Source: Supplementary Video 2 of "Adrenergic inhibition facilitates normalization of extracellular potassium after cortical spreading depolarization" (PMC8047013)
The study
The authors trigger CSD, a propagating wave of tissue depolarization, by applying 300 mM KCl through a small opening over the visual cortex of living mice. They test whether blocking adrenergic receptors changes the CSD and the period after it.

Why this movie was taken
To see activity at cellular level. Two-photon imaging of layer 2/3 of the somatosensory cortex, away from the KCl site, in a urethane-anaesthetized G7NG817 mouse, which expresses the calcium sensor G-CaMP7 in neurons and astrocytes (brighter when calcium rises). No blocker is mentioned for this mouse, so it is presumably untreated. Greyscale, apparently the G-CaMP7 channel only. Three panels show separate periods of one KCl experiment: pre-CSD (left), during-CSD (centre), post-CSD (right). Contrast is set differently in the centre panel, so brightness cannot be compared directly between panels. Each clock (min:s) runs from 00:00 to 01:39, about 1 s per frame; playback is 15 times real time. No scale bar.

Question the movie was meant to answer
What does calcium activity in neuropil and astrocytes look like in each of the three periods, and does it differ between them?

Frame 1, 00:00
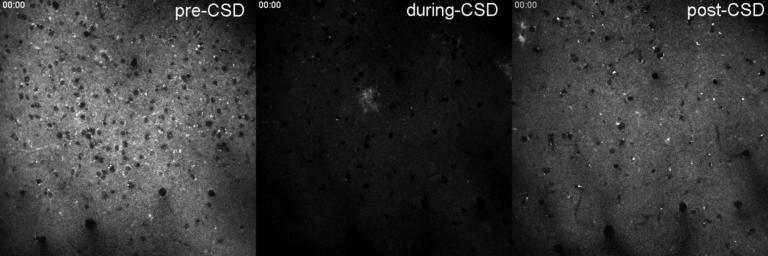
This is layer 2/3 of somatosensory cortex, where neuronal cell bodies sit in neuropil, a dense felt of axons, dendrites, synapses and fine astrocyte processes. G-CaMP7 in both cell types gives the diffuse glow; the small dark discs are probably cell bodies or nuclei with little sensor, and the larger dark, shadowed gaps are probably blood vessels. Pumps and exchangers normally hold cytosolic calcium very low, neurons raise it briefly when they fire, and astrocytes raise it more slowly, largely by IP3-driven release from the endoplasmic reticulum. Noradrenaline is a known trigger of that release.

KCl over visual cortex should start a self-propagating depolarization. From other work, potassium and glutamate spill from cells at the front, neighbours depolarize, and calcium enters until the pumps restore the gradients. The experiment asks how neuropil and astrocytes behave before, during and after it.

In the during-CSD period the wave has not reached this field: the neuropil is uniformly dim on a display scaled for a much brighter event. One bushy territory already glows, most likely an astrocyte in a local calcium event that fills its fine processes, and a second, fainter patch glows at the field's edge. Before CSD the neuropil shows no wavefront; after CSD a bright, astrocyte-like patch lies at the field's edge.

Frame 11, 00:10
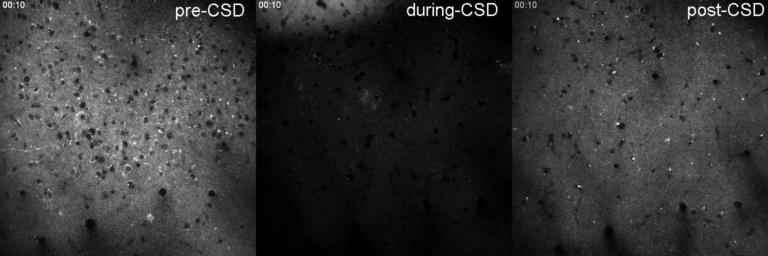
The depolarization wave has now entered the field in the during-CSD period. By 00:10 the neuropil at one margin glows behind a curved, sharply bounded front that was absent at 00:09, while tissue ahead stays dim. The front crosses the neuropil as a continuous sheet rather than cell by cell, which fits potassium and glutamate spreading outside cells and opening voltage-gated and NMDA-receptor channels in neighbouring membranes. Dark discs persist within the bright zone, so calcium there is highest, or best reported, in the neuropil. The sensor cannot separate neurites, the probable source, from fine astrocyte processes.

The bushy astrocyte ahead of the front faded gradually over the preceding seconds, so its event was already ending before the wave reached it. After CSD the edge patch likewise fades.

Before CSD the neuropil is already active. Its calcium rises and falls by several percent from second to second, together across the whole field, and more strongly than in the dark cell bodies. This fits the synchronized slow oscillation of anaesthetized cortex, which layer 2/3 neuropil calcium follows closely (PMC9950142). The other two periods lack this flicker here: the tissue ahead of the wave and the post-CSD neuropil vary by only about half a percent to one percent, so population activity there is probably suppressed. One small astrocyte-like patch also brightens before CSD.

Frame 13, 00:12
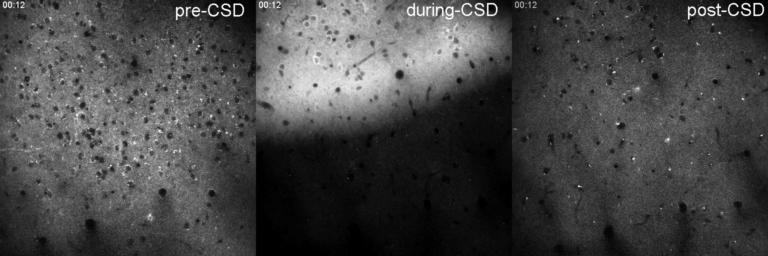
The depolarization is recruiting fresh neuropil at a steady pace: the front advances by roughly one-fifth of the field's width each second and has recruited about a third of the field by 00:12. Tissue at the edge at 00:11 is fully bright one second later, so calcium rises locally within about a second. That speed fits regenerative opening of calcium-permeable channels, with each depolarized strip probably releasing the potassium and glutamate that ignite the next.

Cell bodies join in behind the front. Several now show bright rims around dark centres, probably calcium-loaded cytoplasm around nuclei that exclude the sensor; shape alone does not separate neurons from astrocytes. The larger dark disc and the straight dark channel stay unlit, as expected of vessels.

The front sweeps over the fading astrocyte without visible deflection, so that cell's earlier event did not noticeably block or redirect it. After CSD, a small astrocyte-like patch appears at 00:12, too new to interpret; before CSD, the neuropil keeps flickering together, with no new local event.

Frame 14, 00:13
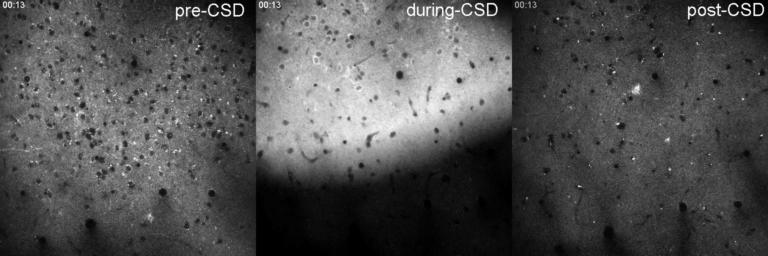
The depolarization keeps recruiting neuropil at the same pace, its front crossing about another fifth of the field and now leaving a little over half of it loaded. That steady advance fits a wave renewed by each strip it depolarizes rather than one weakening as potassium diffuses from the KCl site.

Behind the front, calcium has a travelling crest: the brightest neuropil is now the newly recruited band, while tissue nearer the margin where the wave entered has already dimmed by about a tenth. The local rise is therefore quick and its peak brief, but most of the signal persists. Channel inactivation and calcium extrusion or buffering could trim the peak while continuing depolarization sustains influx; cell swelling could also dilute the sensor. Rimmed cell bodies remain visible behind the crest.

After CSD, the new patch brightens and widens into an irregular territory, supporting a local astrocyte event, probably release from internal stores. Before CSD, the small patch persists without spreading.

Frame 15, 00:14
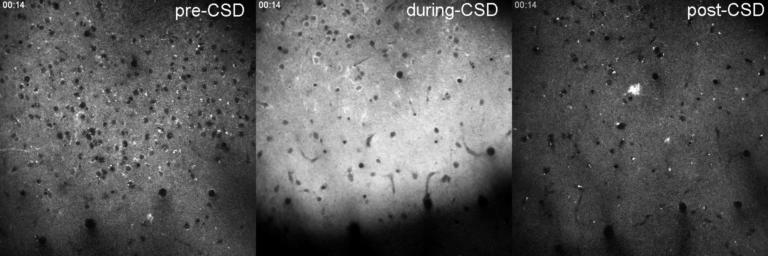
The depolarization has now recruited about three-quarters of the field, its front advancing by about another fifth and leaving the far margin dim. It passes several vessel-like gaps, including a branched one, without stalling or leaving unlit neuropil behind them. That fits potassium and glutamate diffusing around obstacles through continuous extracellular space, with ignition coming from the surrounding membranes.

Behind the crest, calcium eases around the large vessel and nearer the entry margin but stays high across the field, so entry still largely keeps up with removal. This is expected while cells remain depolarized and their pumps have not restored the gradients. Some thin, capillary-like profiles look fainter or broken; constriction is possible, but swelling tissue shifting them out of focus would look the same.

After CSD, the astrocyte-like patch brightens sharply, now about two seconds into its rise and still confined to one territory, unlike the wave. Before CSD, activity is essentially unchanged.

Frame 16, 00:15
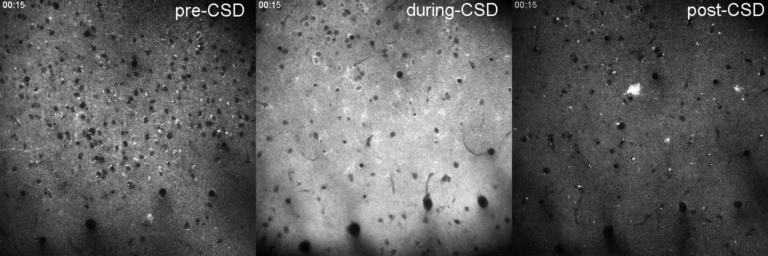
The depolarization has now recruited essentially the whole field. Within a second its front crosses the last dim neuropil, exposing the large vessels near the far margin as sharp unlit silhouettes. The corners still dim also look shadowed before CSD, so they do not show that tissue there was spared.

Behind the front, neuropil calcium eases from its crest but stays high, consistent with brief peak influx giving way to sustained entry. Small brighter patches now stand out in the dimming neuropil, possibly astrocytes or cell bodies whose calcium outlasts that of surrounding neurites.

The curved capillary-like profile beside a large vessel thins, another loses its side branch, and a nearby dark disc vanishes. Constriction may contribute, but the disc's loss favours tissue shifting through the focal plane, probably by swelling.

After CSD, the first astrocyte-like patch stays bright while a second, separate one lights up, suggesting independent events rather than a spreading front. Before CSD, activity is essentially unchanged.

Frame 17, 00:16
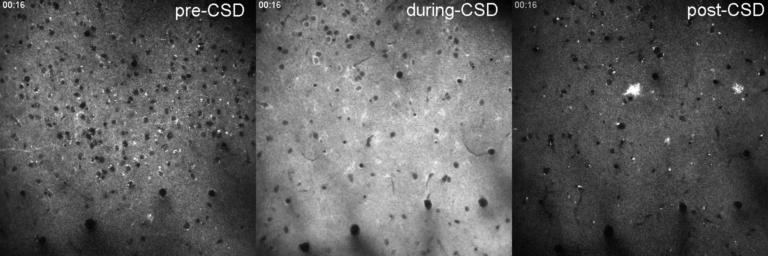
The depolarization has now loaded the whole field, and its calcium crest is leaving. Most neuropil toward the far margin, brightest at 00:15, is already easing, while the last strip along that margin reaches its own peak only at 00:16. Every part of the tissue thus follows the same course, a fast rise followed by a slower partial fall, as expected if influx continues while gradients remain collapsed.

Vessels change more than calcium here. The large profiles near the far margin lose roughly a tenth to a quarter of their width within a second, and the branch of one loses contact with its trunk. Constriction is plausible: in mouse somatosensory cortex, penetrating arterioles narrow to about 75% of baseline as the wave passes (PMC8037646). The large vessel nearer the entry margin keeps its width since 00:14, so the narrowing is selective, as it would be if only some are arterioles. But a few small dark discs nearby also fade, so swelling that shifts the focal plane probably contributes.

After CSD, the second astrocyte-like patch brightens and fills a wider territory while the first stays bright, supporting separate, slower events lasting seconds. Before CSD, activity is essentially unchanged.

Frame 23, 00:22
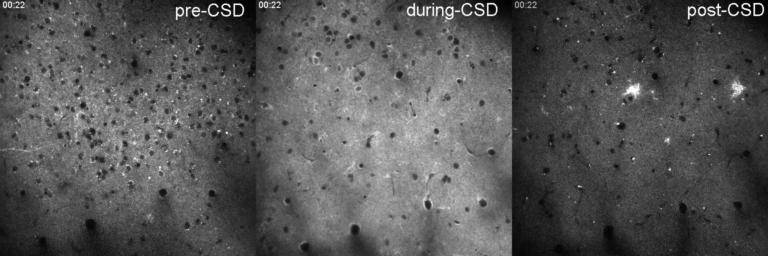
The neuropil is now slowly clearing calcium, while signal around the vessels stays high. From 00:16 to 00:22 the during-CSD glow declines gradually across the whole field, with no receding edge. This fits extrusion and uptake slowly overtaking influx after a rise that took only about a second, although swelling could still be diluting the sensor.

As the neuropil dims, bright rims stand out around several large vessels near the far margin, and a bright strand follows the branch of one. These are probably astrocyte endfeet, which wrap vessels, holding their calcium longer than the surrounding neurites. Some of these vessel profiles have also narrowed slightly, which makes constriction more plausible without excluding a focal shift. Bushy or star-shaped patches also persist in the neuropil, consistent with slower astrocyte calcium.

After CSD, the second astrocyte-like territory fills out further while the first stays bright, so these events last many seconds without recruiting the tissue between them. Before CSD, the small patch fades and the neuropil is otherwise unchanged.

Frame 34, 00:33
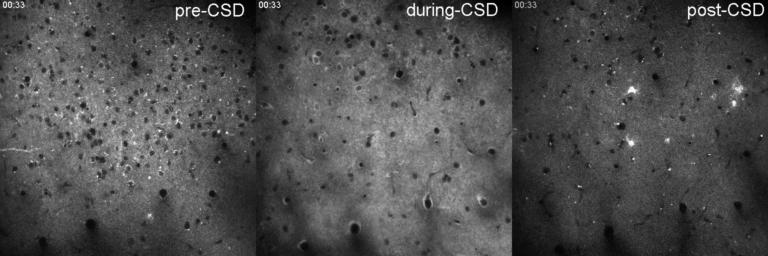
The neuropil keeps clearing calcium more than ten seconds after the wave passed, and it has begun to clear first around some vessels. The during-CSD glow falls steadily across the field, but a dim halo emerges around the large vessel nearer the entry margin: its surround, only slightly dimmer than more distant neuropil at 00:22, is about a quarter dimmer by 00:30, and fainter halos start at two vessels near the far margin. Pumps and exchangers are thus slowly regaining control of the gradients, perhaps soonest where oxygen arrives.

Around the large vessels near the far margin, probable astrocyte endfeet stay bright as the neuropil dims. One of these vessels narrows further inside a thickening bright rim; the others largely hold the narrower width they reached just after the wave. Most small dark discs keep their size and position, so the focal plane looks fairly stable, making constriction more likely, although endfoot swelling could also encroach on the profiles.

After CSD, the first astrocyte-like territory contracts to a compact core, perhaps its soma or thick processes holding calcium after the fine ones clear. The second territory fades as a compact spot brightens beside it from about 00:28, and another separate spot appears by 00:31. Activity thus continues at scattered sites. Before CSD, the small patch near the vessels brightens again by 00:24 and persists without spreading.

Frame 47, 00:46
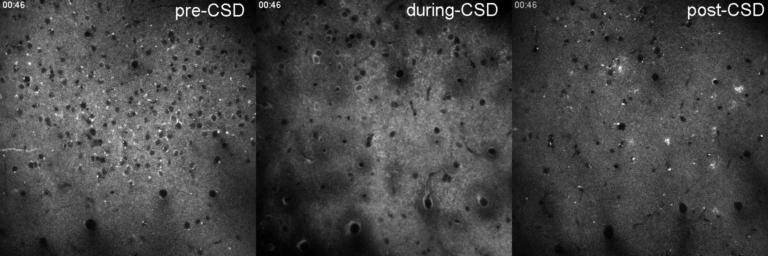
The neuropil now clears calcium in patches rather than uniformly. The halos already started around vessels deepen in the during-CSD field, including one near the far margin that the wave reached last, and further dim islands appear on one side of the field, while a central band stays bright. Recovery here does not simply retrace the wave's path. Tissue near blood-supplying vessels may regain ATP first, because oxygen falls with distance from a vessel; CSD demand is thought to outstrip oxygen delivery, and pump rate depends on it, in modelling built on experimental data (PMC3743836). A fixed shadow from overlying vessels would not deepen with time, so it cannot by itself make these halos, though changing blood volume might.

The larger vessel profiles near the far margin roughly hold their size, so the earlier narrowing has levelled off. Several probable endfoot rims persist inside the dim halos, supporting slower astrocyte clearance.

After CSD, the compact bright cores fade between about 00:37 and 00:42, then a speckled astrocyte-like territory lights up nearby and spreads by 00:46. Events thus keep starting at new sites. Before CSD, the small patch near the vessels fades away, a faint patch near the field's edge rises and falls between about 00:35 and 00:46, and a compact spot elsewhere begins to brighten.

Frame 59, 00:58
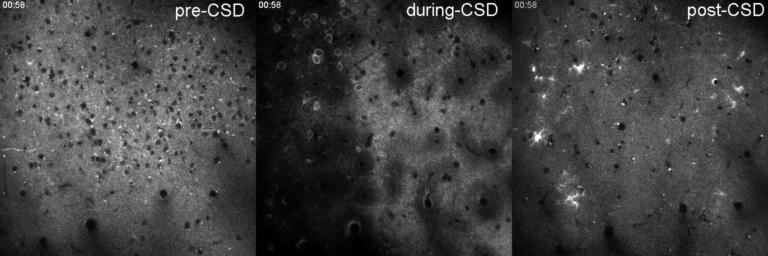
The neuropil on one side of the during-CSD field has now largely cleared its calcium, while the other side stays loaded. From 00:46 to 00:58 the dim islands merge into a continuous dark region with a fairly distinct border, and smaller halos around vessels deepen and widen within the bright tissue. The halos still fit pumps regaining control earliest near a supply of oxygen. The cleared side is harder to explain: it recovers at about the same time near and far from the vessels visible there, so a supply above or below this plane, or another regional difference, must be guessed.

In the cleared region, ring-shaped cell bodies stand out, probably neurons whose somata clear more slowly than thin neurites, which have more membrane per volume; astrocyte somata are not excluded. Several probable endfoot rims fade, so their prolonged calcium rise is also ending.

After CSD, astrocyte-like activity intensifies: star-shaped territories ignite at about 00:50, 00:52 and 00:54–00:58, at separated sites on both sides and in no consistent direction. This clustering suggests a shared trigger, perhaps noradrenaline, or local signalling between astrocytes; the movie cannot distinguish them. Before CSD, the compact spot near the field's edge stays bright and the neuropil keeps flickering together.

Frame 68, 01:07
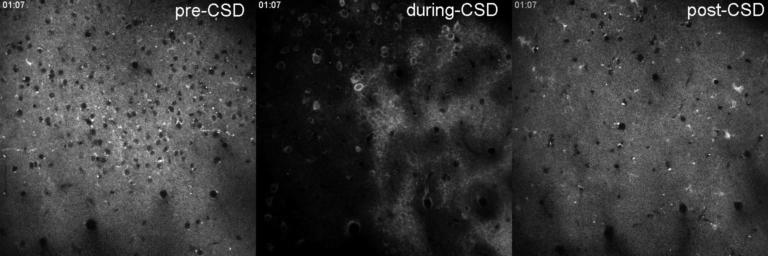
The neuropil is regaining calcium control outward from the vessels on the side that is still loaded. There the halos widen and join between 00:58 and 01:07, leaving bright tissue mainly as strips between them. Neuropil next to a visible vessel clears roughly ten seconds before tissue farther away, which keeps the oxygen explanation open, although oxygen itself is not measured. The strips, which had hardly dimmed since about 00:50, start to fall quickly from about 01:03, as expected if their membranes are beginning to repolarize.

As the bright tissue retreats, ring-shaped cell bodies emerge at its border. Many are probably unmasked as their surroundings clear, but one ring in a pair truly brightens, by about a fifth from 00:56 to 01:07, while the neuropil beside it dims. It may be a neuron still taking up calcium, or firing as it repolarizes. Rings deeper in the cleared zone fade, so somata follow the neurites with a delay.

After CSD, the clustered astrocyte-like activity falls to about half its peak area by 01:04, while compact patches persist on the opposite side. The burst was therefore transient, as expected if stores reclaim calcium. Before CSD, the compact spot near the edge peaks at about 01:02 and stays bright without spreading.

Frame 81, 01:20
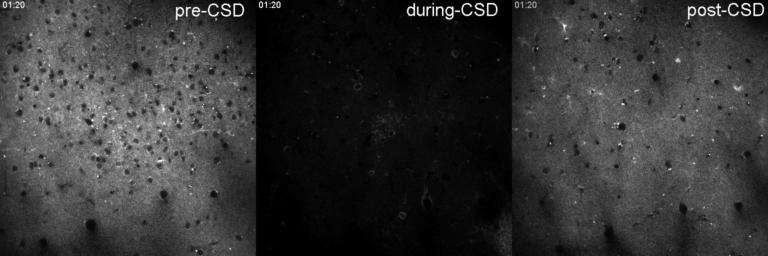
The neuropil has now cleared its wave-induced calcium almost everywhere, about a minute after the front passed. In the during-CSD field the last bright strips, already falling since about 01:03, collapse over some ten seconds, dimming in place as well as shrinking, and by 01:20 only faint central and corner remnants stay bright. A long plateau followed by this late, steep fall fits restored ion gradients: once membranes repolarize, calcium channels close and NMDA receptors regain their magnesium block, so extrusion meets little influx. From about 01:14 the average glow drops below its level before the wave, so resting signal undershoots rather than simply returning.

Most ring-shaped cell bodies fade too, but a few outlast nearby neuropil, as does a probable endfoot rim, again suggesting slower clearance there. A dark field shows calcium recovery, not restored synaptic function.

After CSD, a second astrocyte-like burst ignites at many separated sites, most within about two seconds around 01:09, peaks around 01:11–01:14 and mostly fades by 01:20, although one star-shaped cell persists. Near-synchronous onset favours a shared trigger, perhaps noradrenaline, over slow cell-to-cell spread alone; the first burst, spread over about ten seconds, was looser. Before CSD, the compact spot fades by about 01:16 without any comparable burst.

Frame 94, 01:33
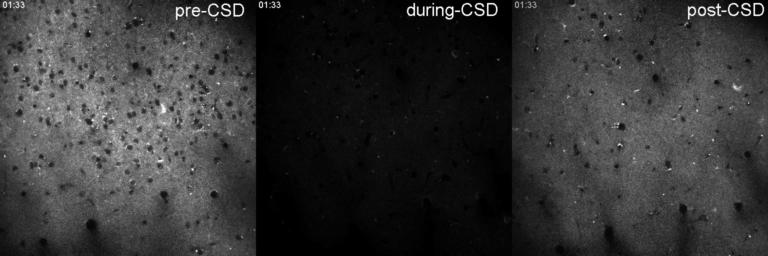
The neuropil finishes clearing its wave-induced calcium and settles below where it started. In the during-CSD field the central and corner remnants fade in place and are gone by about 01:26–01:29, and most remaining ring-shaped cell bodies and the probable endfoot rim dim alongside or shortly after them. The neuropil glow now rests roughly 40% under its pre-wave level on the same display. Lower resting calcium in silenced tissue is likely, since ongoing activity normally adds to the glow, but a small focal shift, acidification or sensor diluted by swelling could contribute. Wide-field imaging of the same mouse line shows a similar undershoot after a wave, confined to the affected hemisphere.

After CSD, the astrocyte network quiets: the star-shaped cell dims gradually, a compact spot fades by about 01:29, and mainly one patch near the field's edge stays bright. No third burst appears, so the two earlier ones do not establish a regular rhythm. At about 01:31 the neuropil brightens for a second across the whole field, a first hint of returning population activity.

Before CSD, one compact patch, possibly astrocytic, brightens from about 01:18 to 01:26 and stays bright without spreading. Isolated events thus need no preceding wave; what distinguishes the post-CSD period is clustered activity across many territories.

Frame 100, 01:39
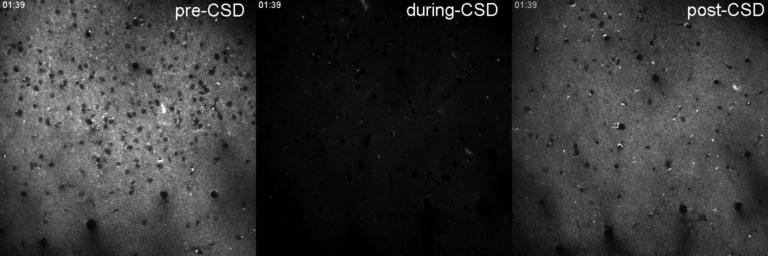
A few separate structures raise calcium in tissue that had just finished clearing the wave. In the during-CSD field the neuropil stays dark, but by 01:39 one elongated profile glows at the margin and another deeper in the field, both near background at 01:33 and rising over the last three or four seconds. Their strand-like shape suggests astrocyte endfeet or thick processes along vessels, though dendrites are possible. They have no wavefront and recruit no neighbouring tissue, so local store release in astrocytes is more likely than renewed depolarization. They could be the first of the scattered events seen after CSD, but the movie ends too soon to tell.

After CSD, the edge patch shrinks and dims without a new burst, while the neuropil again flickers together across the field by one to two percent, still less than before CSD. Synchronized population activity is probably starting to return. Before CSD, the compact patch persists and the flicker continues.

Across the three periods, neuropil flickers in synchrony before the wave, surges as a sheet during it and is nearly still for most of the post-CSD clip; astrocyte-like events are sparse before the wave and clustered afterward. The shared trigger remains untested here, since no receptor is blocked.

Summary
Before CSD, layer 2/3 neuropil calcium flickers by several percent from second to second, together across the field, as expected of the slow oscillation under anaesthesia. There is no wavefront, and only a few small, probably astrocytic patches brighten.

During CSD, the depolarization enters at 00:10 and recruits the neuropil as a continuous sheet, advancing about a fifth of the field per second and crossing it by 00:15–00:16. Local calcium rises within about a second, probably as spilled potassium and glutamate open calcium-permeable channels in the next strip of membrane. The peak eases quickly, but calcium stays high while influx presumably continues. Several vessel profiles narrow by about a third, mostly between 00:15 and 00:19. Clearance starts around some vessels by about 00:30, spreads in patches, then collapses in the remaining strips from about 01:03. The mean glow falls below its pre-wave level from about 01:14 and the last remnants go by 01:26–01:29, leaving neuropil roughly 40% under its pre-wave level. Probable endfeet and some cell bodies clear later than the neurites around them. Two strand-like structures light up by 01:39.

After CSD, the neuropil is nearly still for most of the clip and slowly brightens; a weak synchronized flicker returns from about 01:31. Astrocyte-like territories brighten for seconds at separate sites, clustering in bursts at about 00:50–00:58 and 01:09–01:14, then quieten.

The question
The periods differ. Neuropil varies in synchrony by about 2% per second before CSD, surges everywhere during it (00:10–00:16), takes over a minute to clear and undershoots. Afterward its variation is about 0.3%, recovering to about 1% in the last ten seconds. This is the silencing expected of spreading depression: in urethane-anaesthetized rats, the wave most strongly stops slow activity (PMC10789028). In the companion wide-field movie, the flicker also disappears behind a wave but continues in the opposite hemisphere, which argues against an imaging artefact.

Astrocyte-like events are sparse and small before CSD, hard to separate from neuropil during the wave, and larger and more clustered afterward (00:14, 00:22, 00:50–00:58, 01:09–01:14).

The answer is clear for the wave and good for neuropil silencing, but partial for astrocytes. Both cell types share one sensor, contrast differs, the imaging plane shifted between periods, and this is one experiment with short excerpts. The during-CSD clip already lacks flicker before its wave and shows active astrocytes, so it may follow an earlier wave; the companion movie shows repeated waves. The movie does not test adrenergic receptors.

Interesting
Calcium clears first around several vessels (from about 00:30), about ten seconds before neuropil farther away on the slower side of the field. Oxygen supply may set when pumps recover. The pattern there is clear and is not a fixed shadow, because it deepens with time. The cause is only possible: the other side clears early regardless of distance from visible vessels. Imaging oxygen or NADH alongside calcium, while varying inhaled oxygen, would test this.

Vessel profiles narrow within seconds of the front (00:15–00:19), and bright rims, probably endfeet, then stand out around them. The size and timing resemble arteriole constriction in other mice (PMC8037646), but swelling and focal shift are alternatives; confidence is moderate. A plasma dye with z-stacks would measure true diameter, and astrocyte-specific calcium buffering would test the endfoot role.

Ring-shaped cell bodies outlast neighbouring neuropil (00:58–01:20), and one brightens by about a fifth as its surroundings clear. Somata may extrude calcium more slowly, or fire as they repolarize. The delay is fairly certain, but cell identity and mechanism are not. Neuron-specific and astrocyte-specific sensors, with a ratiometric reference to correct for swelling, would separate these possibilities.

The second astrocyte burst starts at most sites within about two seconds, in no spatial order. In this mouse line, other astrocyte surges are also synchronized within seconds without a travelling wave (PMC4804173), whereas astrocyte events after depolarization elsewhere were not synchronized (PMC8037646). A shared signal such as noradrenaline is plausible; blocking its receptors while imaging would test it.

